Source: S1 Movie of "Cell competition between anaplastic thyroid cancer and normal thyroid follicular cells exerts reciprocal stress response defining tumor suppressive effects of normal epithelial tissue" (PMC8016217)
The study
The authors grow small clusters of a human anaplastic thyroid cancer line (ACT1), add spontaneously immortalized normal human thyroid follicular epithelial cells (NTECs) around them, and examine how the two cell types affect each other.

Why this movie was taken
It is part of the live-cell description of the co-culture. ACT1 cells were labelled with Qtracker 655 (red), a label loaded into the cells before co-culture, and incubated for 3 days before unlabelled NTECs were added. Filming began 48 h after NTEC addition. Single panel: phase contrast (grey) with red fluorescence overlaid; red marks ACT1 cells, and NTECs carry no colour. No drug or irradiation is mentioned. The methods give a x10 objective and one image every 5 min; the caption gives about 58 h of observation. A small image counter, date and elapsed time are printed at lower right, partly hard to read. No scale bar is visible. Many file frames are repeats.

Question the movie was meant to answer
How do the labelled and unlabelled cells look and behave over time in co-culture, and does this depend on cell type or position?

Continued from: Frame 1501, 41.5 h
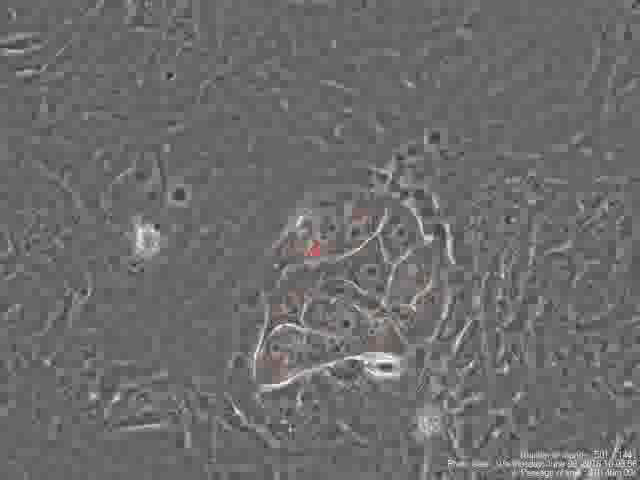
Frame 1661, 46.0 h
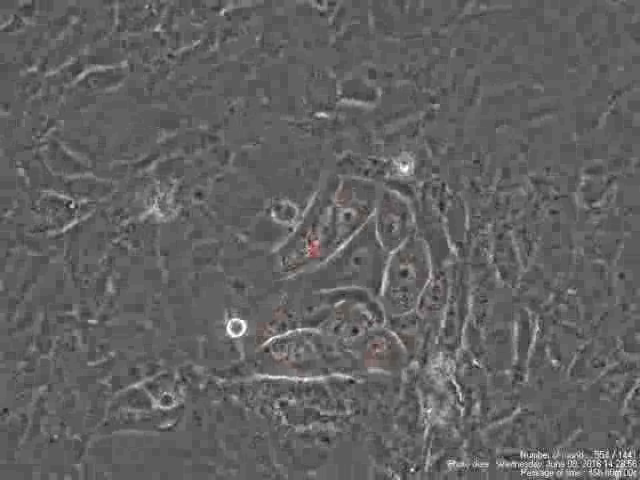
The ACT1 island flattens on its left side and repacks on its right, while small cells keep dying at its border. The thick left rim thins from about 43.7 h and is lost by 46.0 h, so those cells probably thinned or slid under or over NTECs. The oblique lower edge straightens, as a contractile edge would if its left anchor shifted upward. The upper-left Qtracker-bearing cell narrows into a wedge between two long borders, and two nucleated cells on the right become closed ovals. Nested arcs in the lower centre suggest overlap. No ACT1 division is clear.

The lower-right refractile body rounds by 43.0 h, never divides, then turns granular, favouring death. At the upper-right margin an irregular refractile body at 43.1 h condenses into a sphere by 44.2 h. Along the left flank, an elongated cell moored at the island's tip bursts into blebs at about 44.9 h and shrinks to a bright sphere by 45.5 h, leaving a fine tether; its loss may help explain why the left rim disappears. None carries clear Qtracker, so identity is open. The sphere lodged in the upper-left cleft works free from 44.0 h and lies outside as a ring by 45.1 h, so the island can release a trapped corpse.

An NTEC above the island rounds at 45.1 h, splits by 45.3 h and flattens by 46.0 h. Unlabelled cells, probably NTECs, lie elongated parallel to the island's right margin, perhaps aligned by crowding.

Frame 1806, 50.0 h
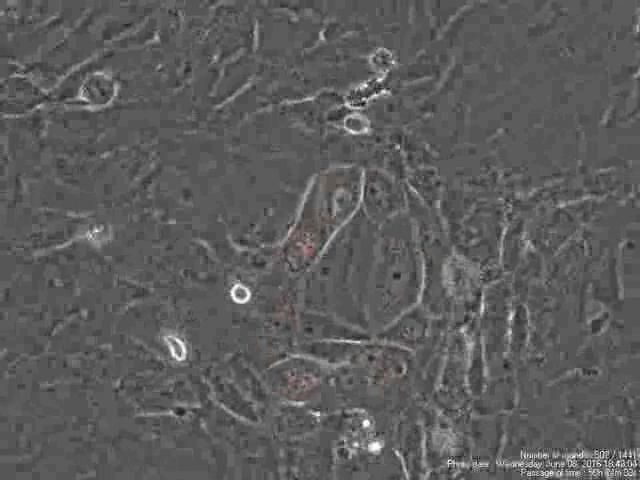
The ACT1 island stretches lengthwise as its right-hand cells open out and its lower cells flatten into a band. The lower oval keeps its closed outline until 47.3 h, widens at its base by 48.0 h, and by 50.0 h is part of a broad, angular field with faint lengthwise borders, probably thin cells overlapping. The nested arcs below relax into nearly parallel borders by 48.6 to 49.3 h, consistent with neighbours sliding or being squeezed flat. The upper-left Qtracker-bearing wedge persists throughout, so repacking is local. No ACT1 division is clear.

Unlabelled cells, probably NTECs, still divide: above the island one rounds at 49.0 h and cleaves by 49.2 h, a neighbour cleaves at 49.3 h, and both pairs flatten by about 49.6 h. Near there, two rings joined by a beaded, blebbing strand appear at 49.8 h and have not spread by 50.0 h. A dying or broken-up cell is likelier than daughters, whose neighbours flattened within half an hour. The upper-right sphere turns granular and fades, and a bleb-like cluster below the island leaves small bright spheres, both favouring death. Left of the island, an unlabelled cell's outline crinkles at 46.8 to 47.0 h and contracts to a refractile spindle by 47.3 h, then to a compact body that shifts toward the island; it resembles the dying spindles of 14.6 and 36.2 h. The left-tip sphere stays undivided.

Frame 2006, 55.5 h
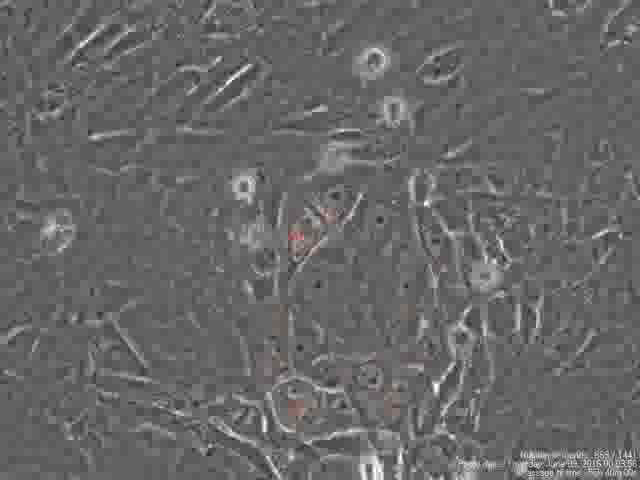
The ACT1 island thins into a broad central field while its lower-left cell thickens. The wide central cells lose most of their border contrast from about 51.8 h, leaving nuclei with dark nucleoli, as flattening would produce. The wedge's thick left edge fades, but its right border extends down the island's left side by 53.7 h. Its Qtracker forms two close patches by then, from vesicle regrouping, overlap or two neighbouring cells. Below, the parallel borders open and a labelled cell rounds into a large, undivided oval from 52.7 h, probably by contraction or compression. Overall the island stays cohesive, and no ACT1 division is clear.

Dead cells collect around and over it. The left-tip sphere drifts across the thin central field from 50.9 to 52.4 h, then fades by 52.9 h, so it lay loose rather than inside a cell. At the upper-left margin an unlabelled body blebs at 51.0 h and is a ring by 51.5 h. The left-hand spindle reaches the lower-left margin at 51.3 h and turns granular by 51.8 h. The rings above the island never spread, a sphere at the upper margin from 52.7 h fades, and one beside the right margin rounds by 50.9 h and later turns granular.

NTECs divide meanwhile: pairs form at 50.6, 51.0 and 51.5 h to the left of and above the island, then flatten. Elongated unlabelled cells, probably NTECs, now line the right and lower-left margins, consistent with crowding.

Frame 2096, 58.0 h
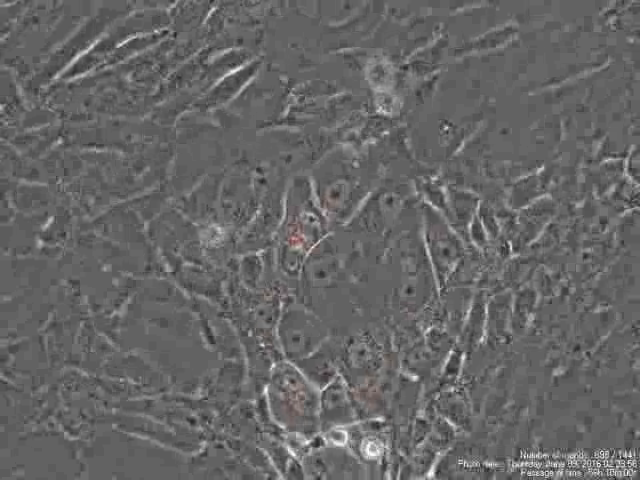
The ACT1 island ends the film cohesive and still sorting its cells, now covering about two and a half times the ground it held at 24.4 h. Inside the upper-left wedge, a border sets a narrow, strongly labelled cell apart from a neighbour whose Qtracker surrounds its nucleus, so the wedge's two patches probably belong to different cells. The lower-left oval becomes a taller, angular cell sharing a three-way contact with its neighbour from about 57.2 h, above a taut lower edge, consistent with cortical tension and crowding. The central cells stay thin, and about eleven nuclei can be picked out in the island.

Left of the island, an unlabelled cell, probably an NTEC, shows a central partition at 55.9 h and flattens into two bodies by 56.3 h, a likely division. The two upper rings drift together, then turn granular with the upper-left one, while the right-margin sphere breaks up by 56.8 h; all favour death. Below the island, a bright oval body is already present and turns granular by 57.2 h. A second, separate body appears against the taut lower edge at 56.2 h, contracts to a comma by 56.6 h and a ring by 57.2 h, so these look like two dying cells rather than daughters. No ACT1 division is clear.

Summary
A cohesive island of ACT1 cells, marked by unevenly shared Qtracker, remodels for 58 h among NTECs without clearly invading or scattering. Its shape probably reflects adhesion between cells, actomyosin tension along free edges, and adhesions that form and release. From 0 to 13 h the cells trade borders within a nearly constant footprint. At 16.2 h a lower labelled cell forms a stalk between concave arcs, then withdraws abruptly at about 22.4 h, leaving a compact, thick-rimmed island at 24.4 h. The island then spreads: its outlined area is about 1.6 times the 24.4 h value by 32.4 h, twice by 48.4 h and 2.5 times by 58.0 h. A rounded, faintly labelled profile persists on its right at 35.7 h and flattens by 41.5 h. From about 50 h the centre becomes broad and thin, while cells at the lower end stay thick-edged.

Around the island, unlabelled cells, probably NTECs, divide repeatedly (12.3 to 13.3, 16.6 to 17.3, 29.3 to 30.2, 49.0 to 51.5, 55.9 to 56.3 h), once right against the margin (37.9 to 38.3 h). Others bleb, condense within about half an hour to an hour, then degenerate. Elongated cells increasingly line the island's margin. No ACT1 division is clear.

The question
Partly. Cell type matters in what I could see: labelled cells stay grouped, slide past one another and show neither clear division nor clear death, whereas unlabelled cells divide, die and elongate. Position probably matters for death. Of roughly 28 cells or bodies I could follow into a refractile sphere or ring, about 16 began touching the island's margin or cleft, though that strip is a small part of the field; it was also watched most closely. In the study's companion movie (S2), a caspase-3/7 reporter lights up round bodies beside an ACT1 cluster, and its caption names these as NTECs, so apoptosis of neighbouring NTECs is the likeliest reading here, although this film carries no death reporter. Within the island, marginal ACT1 cells form tense arcs, points and stalks (16.2, 24.4, 35.7 h), while central cells end thin and broad (58.0 h). One island, no ACT1-only or NTEC-only control and patchy label prevent attributing these differences to co-culture. Some apparently unlabelled cells may be ACT1, and Qtracker can pass between cultured epithelial cells (PMC3124493).

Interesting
1. Unlabelled cells repeatedly bleb and condense at the island's border (7.4 to 8.1, 17.7 to 18.9, 33.4 to 34.0, 44.9 to 45.5 h), sometimes several within an hour. This could be killing of normal neighbours by ACT1 cells, crowding-driven loss or trapping of loose corpses; trapping alone is unlikely where blebbing starts in place. Confidence that cells die is high, in their NTEC identity fairly high, in enrichment at the border moderate. Stable nuclear labels for both types plus a caspase reporter, with deaths mapped by distance and compared with NTEC-only cultures, would test it.

2. The margin alternates between concave arcs, release and smoothing (16.2 to 24.4, 30.2 to 32.3 h), suggesting a contractile edge held by a few adhesions. Confidence is moderate, because NTEC pressure could bend it. Imaging actin and myosin, laser-cutting the arcs and inhibiting myosin would separate these.

3. The island gains area without a clear ACT1 division, from 26 h onward, as border deaths accumulate. About eight nuclei can be picked out at 5 h and about eleven at 58 h, but flattening exposes nuclei, so missed divisions, hidden nuclei and NTEC intermixing all remain possible. Spreading into ground vacated by dying NTECs is an attractive guess. Confidence in the spreading is high, in its cause low. Nuclear tracking, EdU and senescence markers would help.

